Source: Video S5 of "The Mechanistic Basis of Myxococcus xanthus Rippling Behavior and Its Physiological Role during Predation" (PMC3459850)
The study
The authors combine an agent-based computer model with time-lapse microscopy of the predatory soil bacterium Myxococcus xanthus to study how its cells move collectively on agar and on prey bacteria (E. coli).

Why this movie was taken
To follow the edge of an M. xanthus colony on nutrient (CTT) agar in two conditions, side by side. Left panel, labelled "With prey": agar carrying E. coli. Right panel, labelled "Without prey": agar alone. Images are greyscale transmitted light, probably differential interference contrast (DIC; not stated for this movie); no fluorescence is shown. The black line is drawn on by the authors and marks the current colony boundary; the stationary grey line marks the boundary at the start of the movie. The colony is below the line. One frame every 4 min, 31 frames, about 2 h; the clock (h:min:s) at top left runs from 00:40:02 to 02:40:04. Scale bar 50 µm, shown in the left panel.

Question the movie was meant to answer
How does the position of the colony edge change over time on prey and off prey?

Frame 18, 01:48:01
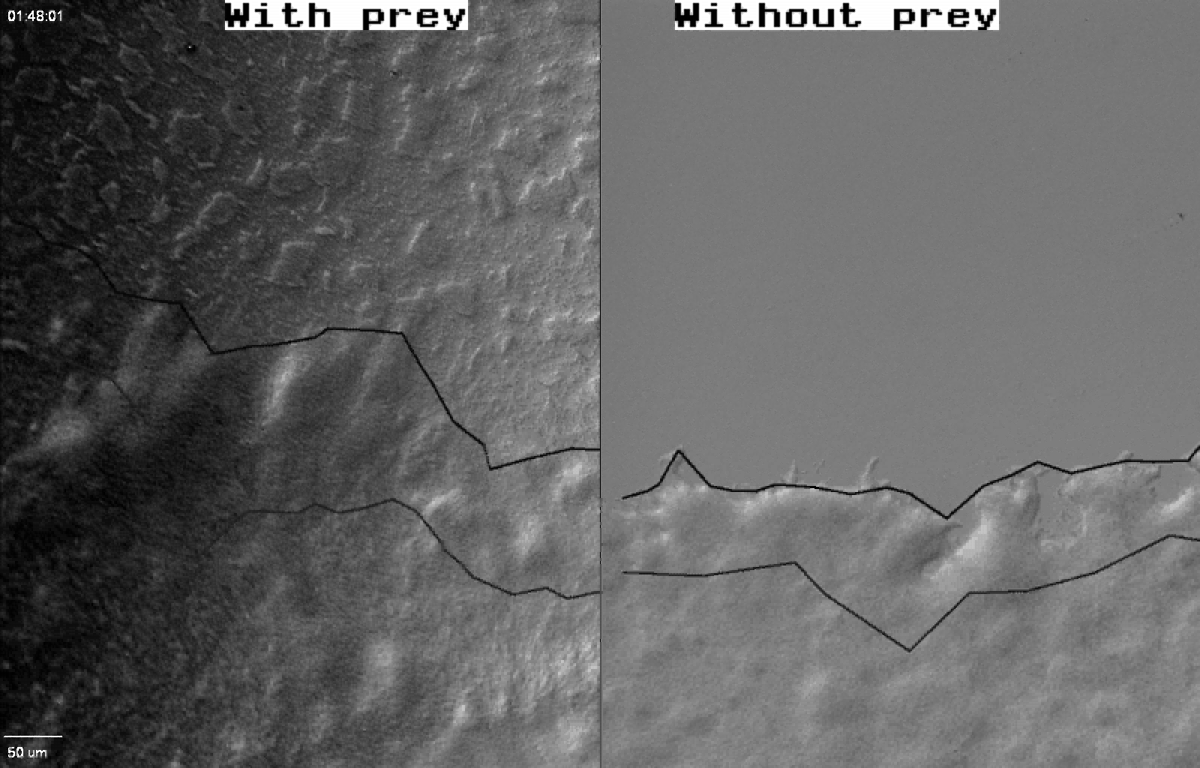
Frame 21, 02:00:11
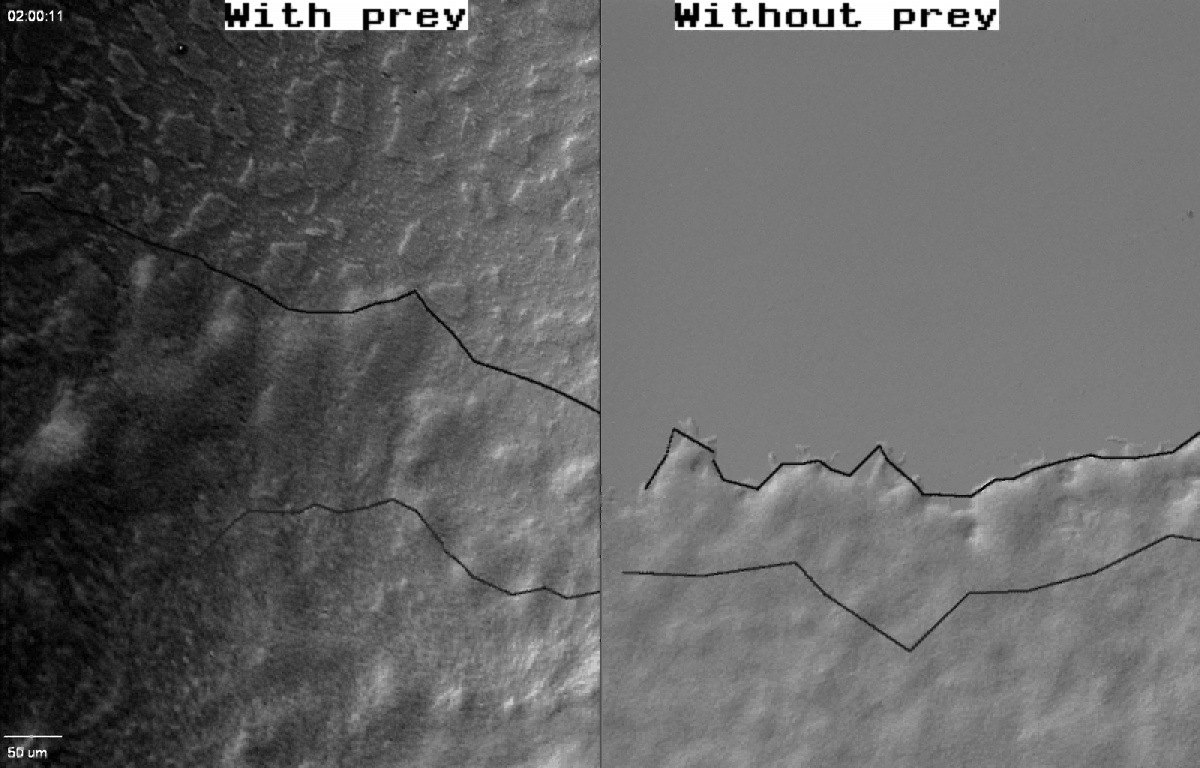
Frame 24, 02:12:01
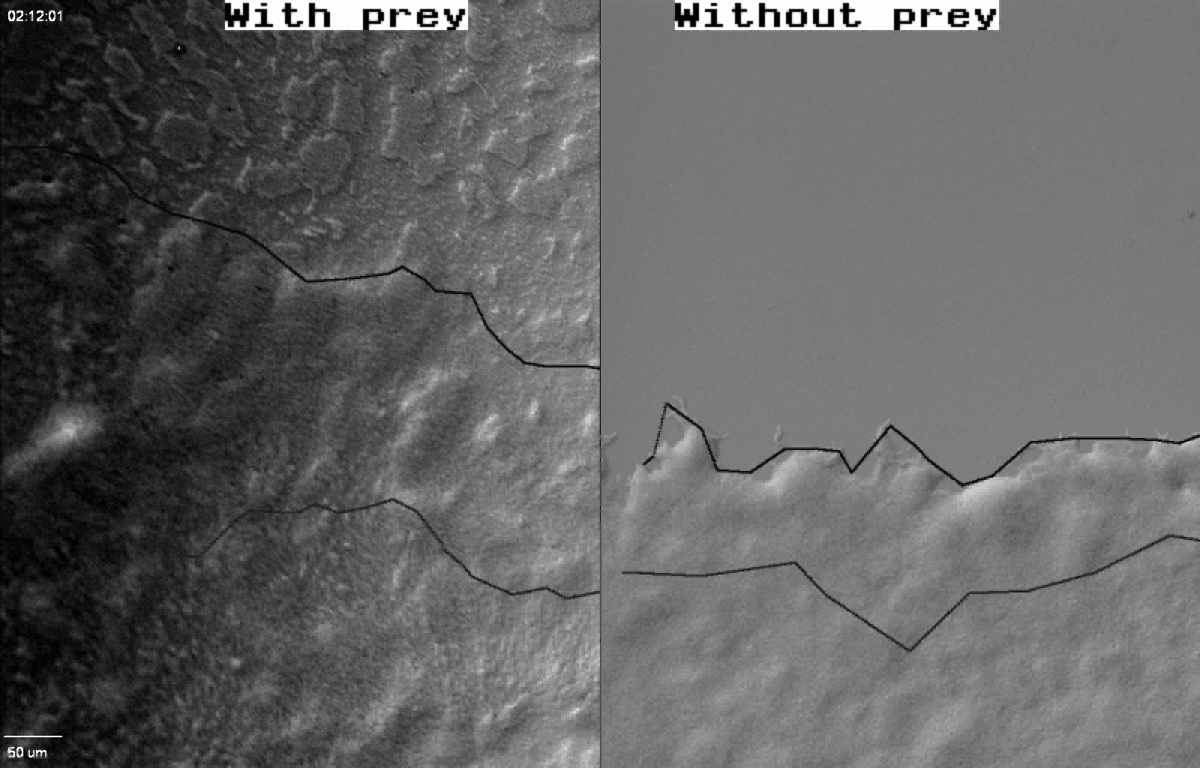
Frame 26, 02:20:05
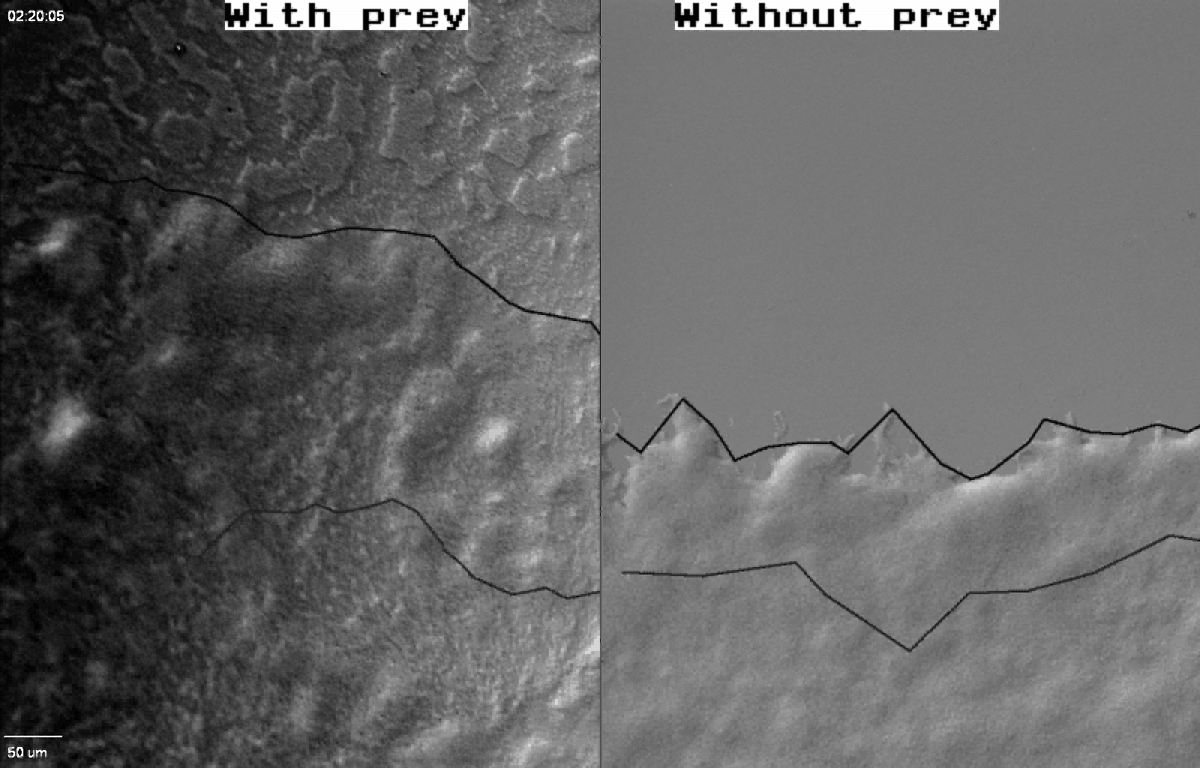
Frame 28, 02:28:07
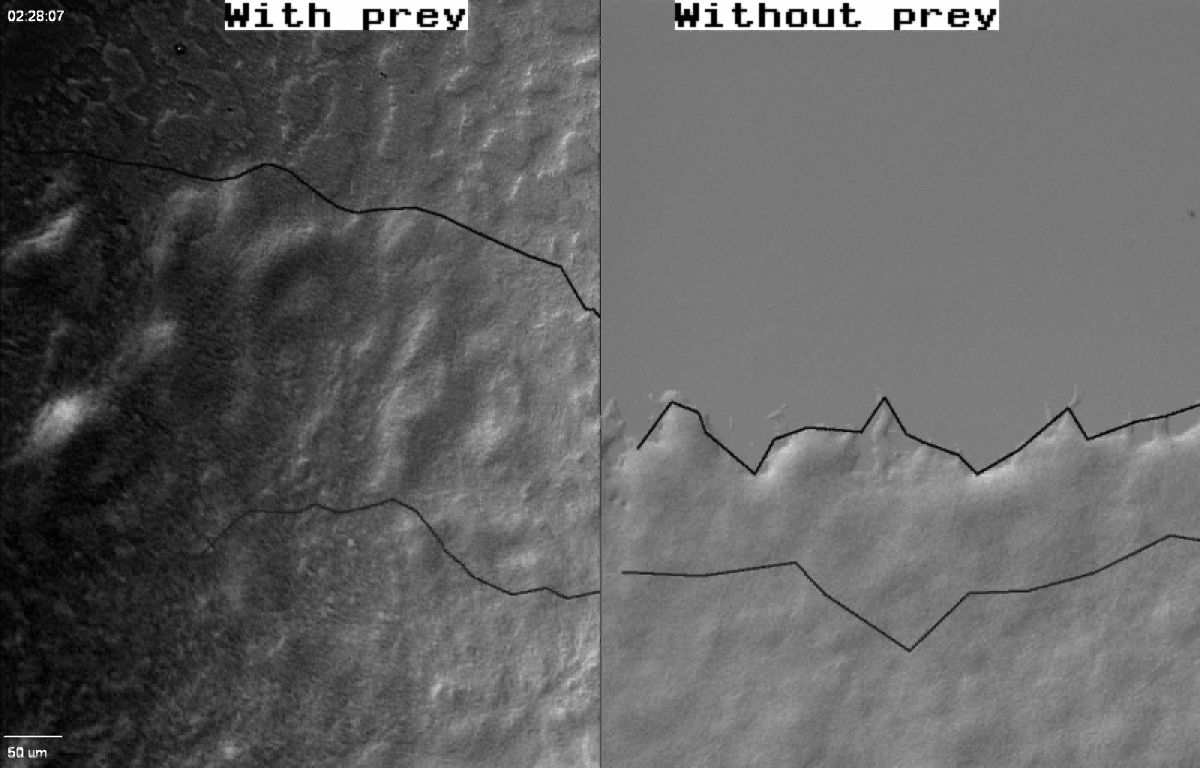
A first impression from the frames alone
Ripple-like alternation occurs in the older swarm rather than at the fresh prey contact. Mounds and gaps deep behind the starting boundary tend to swap between 4-min frames and partly return after 8 min, most clearly from about 02:00. Ridges near the advancing front hold their place. From other work, prey contact is thought to trigger the reversals that make ripples, so strongest rippling where live prey is freshest might be expected. One inference is that rippling needs a dense, aligned layer plus accumulated lysate, and develops with a lag behind invasion. Streaming cells at the front could also suppress it. The prey-free sheet shows no such alternation. No crest can be followed at this sampling.

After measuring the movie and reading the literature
Bacterial waves start behind the invading edge
In this one film of predatory bacteria crossing a layer of prey, back-and-forth waves with a 10-minute rhythm grew up well behind the advancing edge, while most of the strip nearest the edge, and the whole prey-free sheet, showed none.

When Myxococcus invades a prey lawn, bands of cells surge back and forth as ripples. The first reader saw mounds and gaps swap in the older swarm but not near the front.

First, the limits. This is one field per condition. No crest or cell can be followed at 4 min, and density, alignment and lysate cannot be measured, so the cause is untested.

The swap is real. In frames 18-31 the deep zone loses its pattern after one frame (correlation 0.02), regains it after two (0.32) and again after five (0.31); lag 2 beats lag 1 in 12 of 12 cases. A score for this 10 min rhythm was matched by 0 of 5,000 shuffles; it was absent in the deep zone early (p=0.37), in the near-front zone (p=0.93) and off prey (p=0.999). By tile, 10 of 18 at least 104 µm behind the front pass, 1 of 7 nearer, 0 of 24 off prey; beyond 150 µm the score rose in 13 of 14 tiles. Against this, a stricter yes/no rule was no better than shuffles, the dark left strip passed in 1 of 12, and a second near tile was suggestive. Front ripples a quarter as strong would be missed.

The place needs correction: a rhythmic patch straddles the starting boundary, where static mounds give way to alternating bands. Onset did not follow time of coverage across 12 tiles (rho 0.28, p=0.38), so a lag after invasion is not separated from a change across the field.

Three of three other films show the same time scale, 8-11 min; in S6 it is absent off prey, and in S3 it strengthens over hours. The best account is ordinary predatory rippling, which probably needs time and density to organise. The paper already says ripples form only on prey, take about 3 h and have a period near 10 min. A review ties rippling to prey contact at higher cell density, and a later study saw ripples within the first few hours on prey. What remains new is only the map against a moving front; the Berleman papers could not be read.

One loose end: the paper uses this film to argue that ripples speed expansion. The drawn edge moved 4.5 µm/min before clear ripples, 1.1 in between and 3.1 after, against 1.1-1.5 off prey. Edge points were picked by hand, so this is a question, not a result.

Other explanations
1. Weak front ripples hidden by slow relief or low contrast, 25%. For: quarter amplitude would be missed; 2 of 7 near tiles positive. Against: front-zone score negative, p=0.93.
2. Whole-field switch with clock time (drying, layer thickening), 25%. For: tiles covered at different times gain rhythm together, no link of onset with coverage. Against: front and prey-free sheet do not switch.
3. Lysate must accumulate, 20% as main cause. For: the paper postulates that prey macromolecules raise signalling. Against: not measured; the paper expects them to be roughly uniform and to vary little over a wave period.
4. Streaming at the front suppresses reversals, 15%. Fits static ridges; no cell tracks.
5. Focus, lamp or frame-parity artefact, under 3%. Period is 2.5 frames, zone-specific; sideways shift of the upper image fades by about frame 21 while the rhythm goes on.
6. Random streaming without ripples, 5%. Does not give a return at lag 5 beyond 5,000 shuffles.
The causes (2-4 and the lag/density account) can act together, so percentages overlap.

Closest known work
PMC3459850 (opened; source, nearest): same ripples, same delay after coverage, same prey dependence. Left as new: a map of rhythm against a moving front in one field.
PMC8570273 (opened passages): ripples only on prey, throughout the swarm within the first few hours; no front-gap measure in passages read.
PMC4880591 (opened passages): review; each crest oscillates with no net displacement, and prey contact yields rippling at higher cell density, already a reason for a thin front to lag.
PMC10495355 (opened; 'rippl' only in the reference list). PMC8460266 (opened; no match).
PMC8468851, PMC6971385: seen in search only. Berleman 2006 and 2008, the likeliest prior reports, were not found in searches 28-29 (a guessed id was not in the open collection) and remain unread.

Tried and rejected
My first draft's 'roughly an hour after coverage' as a law: withdrawn, onset unrelated to coverage across 12 tiles. A sharp 100 µm border: withdrawn (2 of 7 near tiles positive). A strict yes/no tile count as proof: rejected, 7 of 18 against a shuffled maximum of 9; replaced by a continuous score with its own shuffle. Strict 8-min alternation: rejected, 10 min. 'Behind the starting boundary' as the true border: rejected. A whole-sheet rhythm: rejected, dark left strip 1 of 12. Alternating lamp or focus: rejected. Exact front speeds: unreliable.

